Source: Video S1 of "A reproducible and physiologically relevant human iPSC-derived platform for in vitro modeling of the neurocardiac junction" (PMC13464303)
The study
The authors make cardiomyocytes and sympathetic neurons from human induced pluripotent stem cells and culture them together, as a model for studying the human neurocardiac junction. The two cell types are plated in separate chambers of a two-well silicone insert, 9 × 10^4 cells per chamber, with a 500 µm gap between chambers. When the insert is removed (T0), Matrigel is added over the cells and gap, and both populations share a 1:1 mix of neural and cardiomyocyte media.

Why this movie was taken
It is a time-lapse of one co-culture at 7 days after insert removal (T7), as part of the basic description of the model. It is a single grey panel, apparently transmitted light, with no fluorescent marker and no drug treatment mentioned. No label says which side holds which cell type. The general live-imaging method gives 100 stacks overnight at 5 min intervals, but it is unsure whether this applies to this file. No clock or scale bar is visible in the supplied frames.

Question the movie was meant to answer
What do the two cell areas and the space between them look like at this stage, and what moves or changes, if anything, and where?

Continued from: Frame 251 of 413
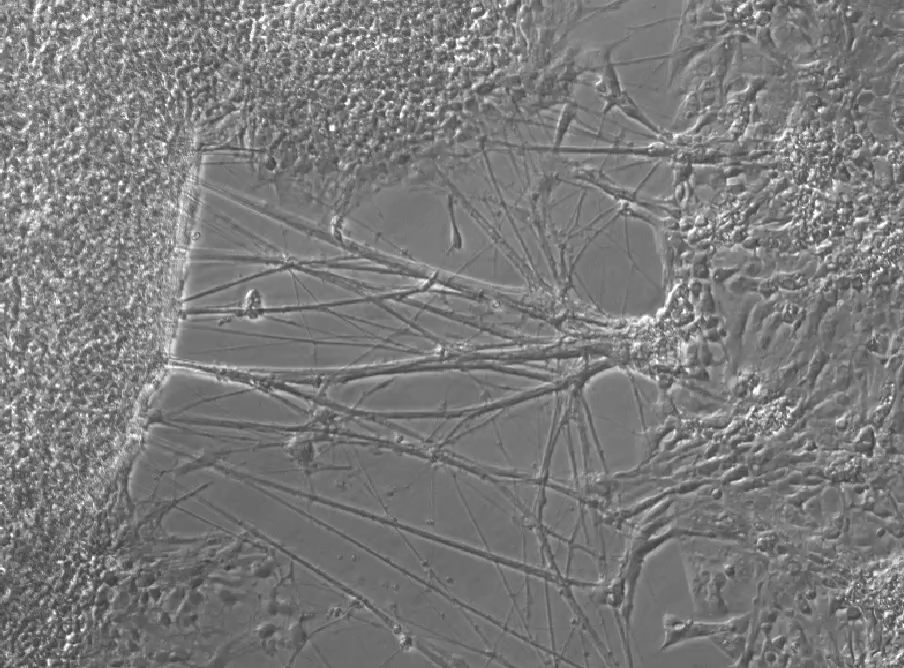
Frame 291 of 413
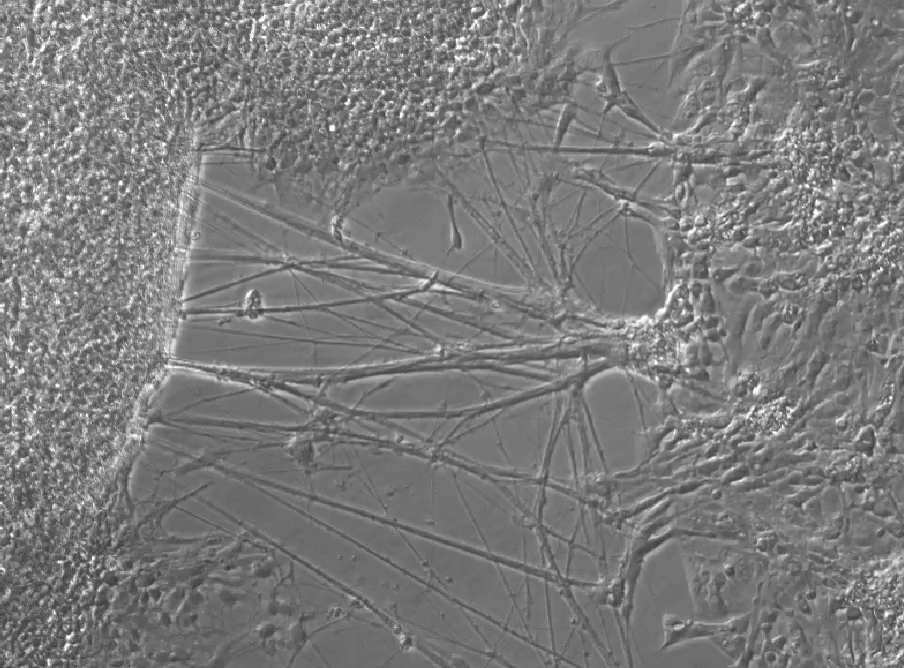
The cardiomyocytes rest through this interval, with no twitch, growth or migration. The cluster makes up the last small part of its return over roughly fifteen frames, then it, the rim and fine neurite of the cell-free window beside it, and the broad ridged cells beyond all keep their positions.

A fast recoil followed by a slow creep is how viscoelastic tissue usually unloads: stretched cables and cell cortex spring back first, then matrix and cytoplasm flow the rest of the way, and slow calcium removal would look similar. Image refresh after the beat could exaggerate the creep, so this is a guess. The quiet that follows is about as long as the pauses between earlier beats and fits ordinary diastole in muscle pacing itself roughly once every fifty frames.

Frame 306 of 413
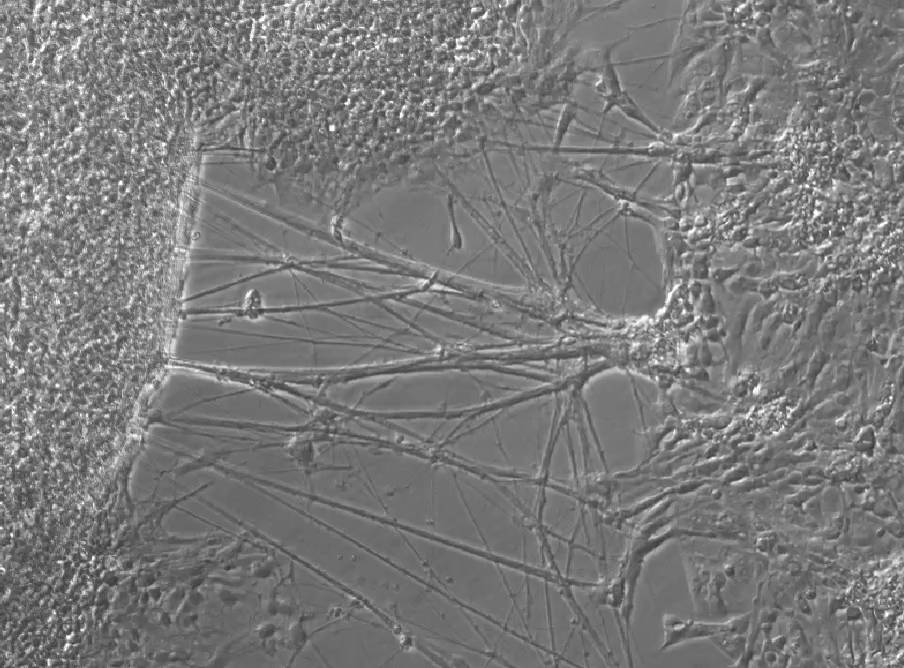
The cardiomyocytes go through one complete beat. The cluster is jerked toward the interior of the looser area at frame 292, again about 50 frames after the previous beat, stays drawn in for about six frames, then recoils and is close to rest at the end of the interval. The cables entering it make the same excursion.

The cluster and the cable ends move by about the same amount, but the tissue on the cluster's far side hardly moves. The shortening is therefore concentrated in the cluster or the narrow band where it joins the looser area, with the cells beyond acting as a fixed base. Either the cluster contains cardiomyocytes, or it is passive cargo tugged by muscle at its rear. In both cases the axons that end here are stretched with each beat. Neuronal firing would be invisible without a calcium or voltage signal.

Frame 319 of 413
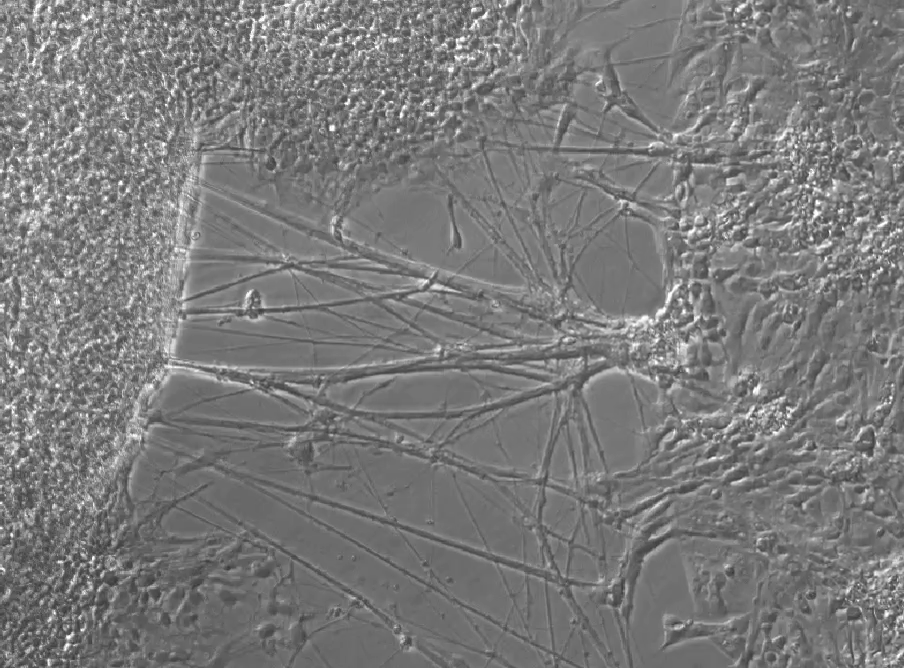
The muscle rests between beats, with no growth or migration. The rounded cluster, the cables entering it and the broad ridged cells beyond keep their positions, and the granular clumps show only faint texture flicker with no shared pull and release.

The fine neurite in the cell-free window consists of nearly straight segments meeting at a kinked branch point, so it is probably under light tension. Three strands pulling on one point settle where their forces balance, and a change in pull on any of them should shift that point. It stays put during this pause, so the resting tension from the node above and from the window's rim is steady. Even in full beats it has moved only slightly, which suggests that this side branch carries little of the contractile load compared with the thick cables.

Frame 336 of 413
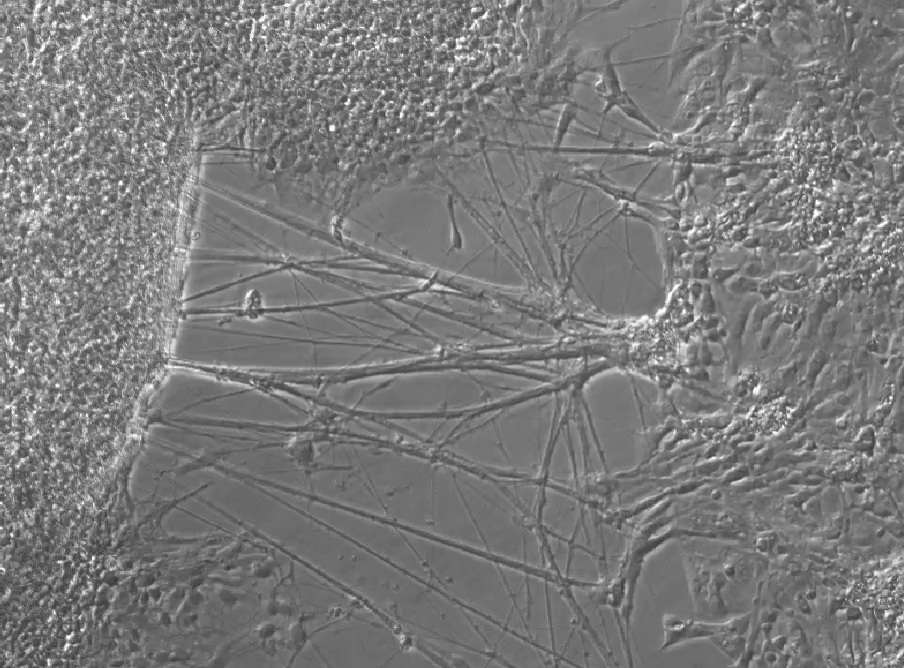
The muscle rests between beats, with no growth or migration. The branch point of the fine neurite in the cell-free window stays put, as do the rounded cluster and the broad ridged cells beyond it. This is a normal pause, since the last contraction came near frame 292 and beats have been about 50 frames apart.

The small swellings along the thinner neurites also keep their places. They could be varicosities, the sites where sympathetic axons store and release noradrenaline, but small cell bodies, debris or early axonal beading would look similar without a marker. Their stillness does not mean that the axons are inactive: vesicles and mitochondria usually travel at around a micrometre per second or less and are probably too small to resolve here, so transport could continue inside neurites that look motionless.

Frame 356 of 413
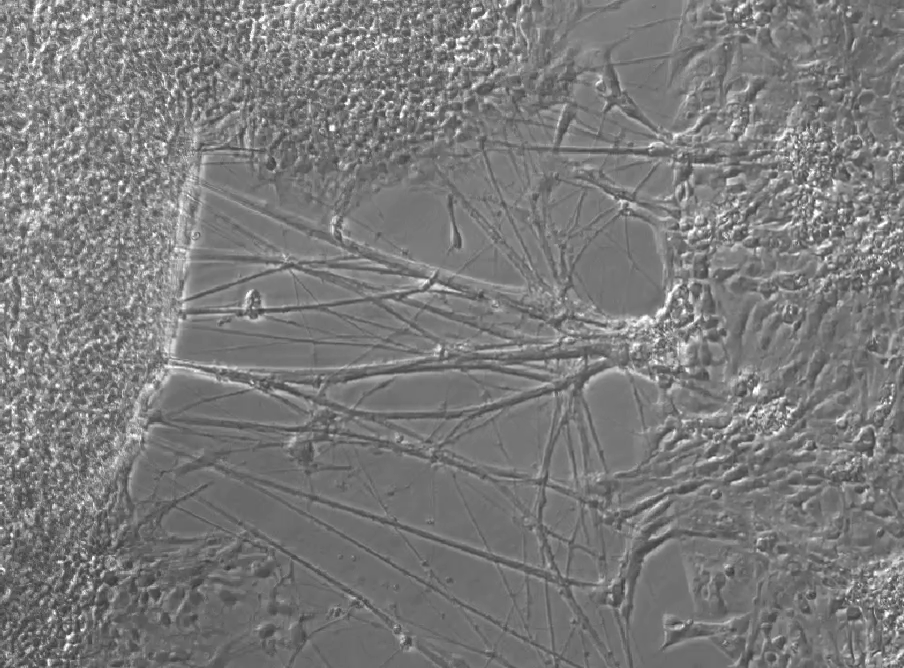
The cardiomyocytes beat again, about 49 frames after the last. The cluster starts to creep inward near frame 339, is pulled fully toward the interior of the looser area by frames 341-343, and is back near rest by about frame 351. The cables converging on it are drawn with it.

The upper cable behaves differently and offers a structural clue. It does not end at the looser area's edge but continues among the cells toward a large granular clump, and it hardly shifts during the beat. The clump itself makes a small movement in step with the cluster, so it probably contains or adjoins cardiomyocytes, and axons from the still, dense layer could be growing in to innervate it. The upper cable is probably attached along its length to anchored cells, whereas the lower cables end on a part of the muscle that is free to move. Its direction of growth cannot be read from shape alone.

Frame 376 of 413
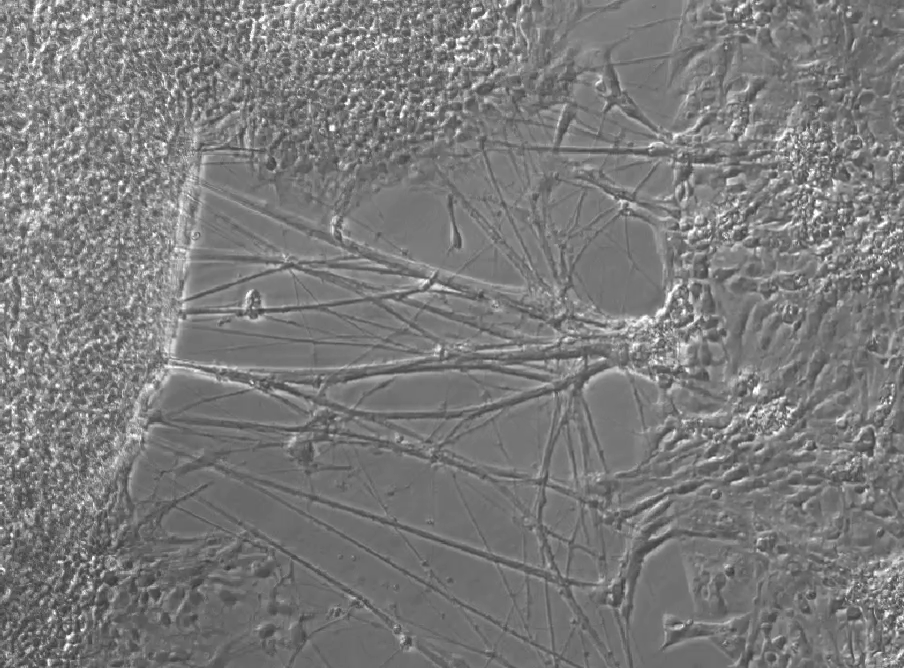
The muscle rests between beats. The cluster where the cables converge, the branched neurite in the cell-free window beside it and the broad ridged cells beyond keep their positions, and the granular clumps flicker faintly without drawing their neighbours in. Nothing grows or migrates.

The pauses seen so far set what the movie can say about neurocardiac control. Noradrenaline usually speeds and strengthens beating through β-adrenergic receptors and cAMP, so rate and pull size are the right readouts. Here both have stayed within a narrow range, with beats about 50 frames apart. Without cardiomyocytes alone for comparison, or a stimulus to the neurons, this could be intrinsic pacing or pacing under steady sympathetic tone. The bridge is therefore evidence of lasting physical and mechanical contact at day 7, while working transmission remains untested.

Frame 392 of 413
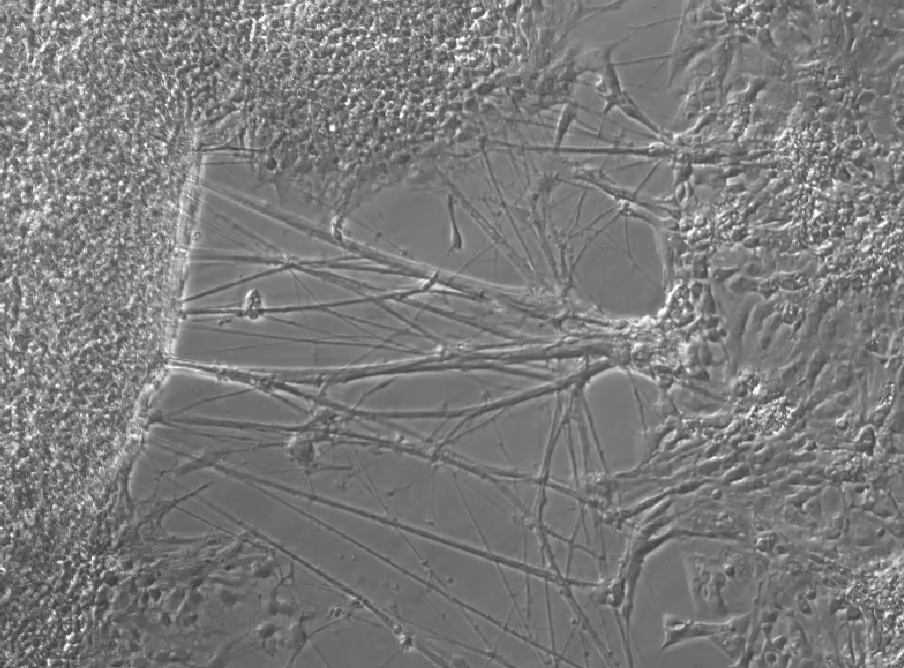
The muscle rests for most of this interval and starts to contract at its end. The cluster, the branch point of the fine neurite beside it and the broad ridged cells beyond hold still until frame 391; at frame 392 the cluster and the cable ends are already part of the way toward the interior of the looser area. This comes about 51 frames after the previous beat, so the rhythm has held.

Such steady pacing needs no neural command. iPSC-derived cardiomyocytes usually pace themselves through the HCN current and rhythmic calcium release from the sarcoplasmic reticulum, and coupled cells then fire together. Both slow when cells cool outside an incubator, and the shared half-neural medium could also alter excitability, so the absolute rate should not be read as neuronal speeding or slowing. The neurons may adjust it, but nothing here reports their activity.

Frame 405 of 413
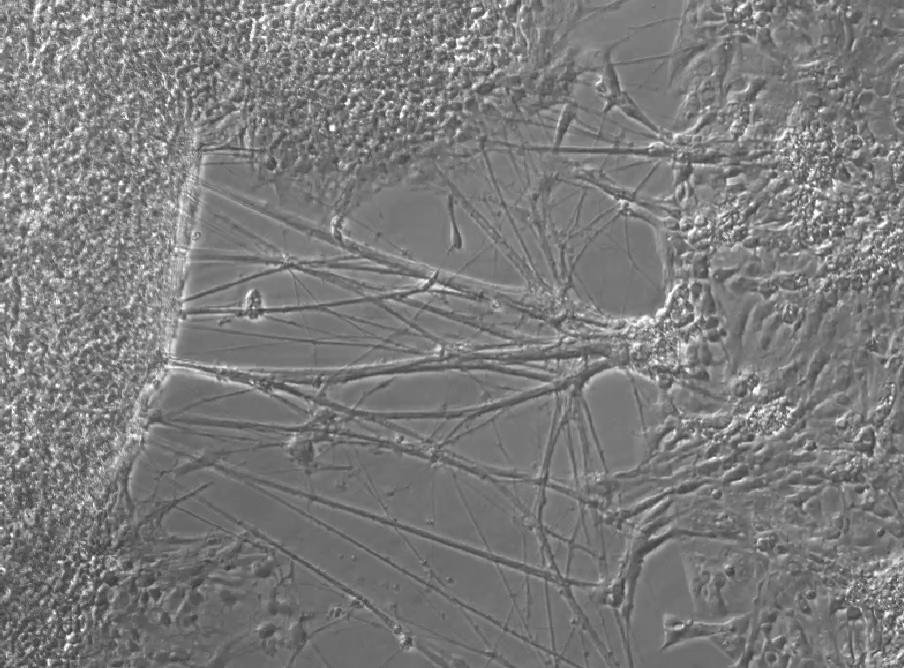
The cardiomyocytes complete one more beat. The cluster reaches its furthest position toward the interior of the looser area at frame 393, stays drawn in until about frame 398, then recoils and is nearly at rest by the end. The cables move and return with it, while the upper cable's entry into the looser area shifts only slightly.

The layout also hints at how the gap was crossed. Part of the dense layer still ends in a nearly straight edge, probably left by the insert wall, and mostly thin processes extend beyond it, whereas packed cells have spread farther into the gap next to it. Along the straight stretch, the bridge was therefore probably built mainly by process outgrowth, with cell bodies held back by cohesion or adhesion. Since the looser side is the one that beats and the dense layer does not, these processes are probably sympathetic axons that grew from the dense layer to the muscle, though their growth was not filmed.

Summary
By day 7, long, bundled axon-like processes bridge the gap, and several converge on a rounded cluster at the edge of the looser cell area. This junction beats. The cluster is pulled toward the interior of the looser area and springs back, with full beats starting near frames 43, 92, 138, 191, 242, 292, 341 and 392, and the end of an earlier pull visible in frames 9–12. Each pull moves the cluster by a little under 1% of the gap, about 3–4 µm if the edges still lie roughly 500 µm apart, and lasts about 6–9 frames. The cables are drawn along and recoil to the same lines. This fits spontaneous cardiomyocyte contraction: calcium-triggered shortening, then relaxation.

Between beats, the cables and free edges keep their places, with no convincing growth or migration. If playback is 25–30 frames per second, beats come about every 1.7–2 seconds, within the range published for single iPSC-derived cardiomyocytes (PMC3984432).

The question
One area is a dense, packed layer; the other is looser, with granular clumps and flattened cells. Axon-like cables, fine neurites and a few cell bodies span the space between them. The lasting structure does not visibly change, and finer neurites appearing later are probably clearer compression.

What moves is the looser side and the bridge. The cluster moves most. Granular clumps elsewhere in the looser area twitch by smaller amounts within a few frames of it, and the flattened cells barely move. Along the cables the movement falls to about a quarter by the dense edge, and the dense layer itself stays still. The looser area is therefore very probably the cardiac side and the dense layer the neuronal source, although no marker confirms this. The movement shows mechanical coupling, and nothing here tests synaptic transmission.

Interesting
1. The beat intervals are nearly regular, about 45–54 frames. This could reflect intrinsic pacemaking or slight modulation by neurons. I am sure of the rhythm, but not of its cause, and compression blurs the timing by a few frames. Recording calcium in both cell types, stimulating the neurons and then adding propranolol would test this.

2. Each beat stretches the axons that end on the cluster, by roughly half a percent along the gap, while axons entering the looser area elsewhere hardly move. Repeated strain could help mature these contacts or could damage them; that is a guess. Comparing varicosities and survival on the moving and still cables, with contraction blocked by a myosin inhibitor in a parallel culture, would separate these.

3. Several cables converge on the part of the looser area that moves most. Cardiomyocytes supply nerve growth factor to sympathetic neurons at close contacts in other co-cultures (PMC9321700), but cardiac fibroblasts can also be a rich source (PMC3828385), and early axons could simply guide later ones. Cables pulling on a loosely anchored cluster could also make it freer to move. The convergence is clear, but its cause is not. Staining for tyrosine hydroxylase, cardiac troponin T and synapsin, plus imaging from T0 with nerve growth factor blocked, would test these.

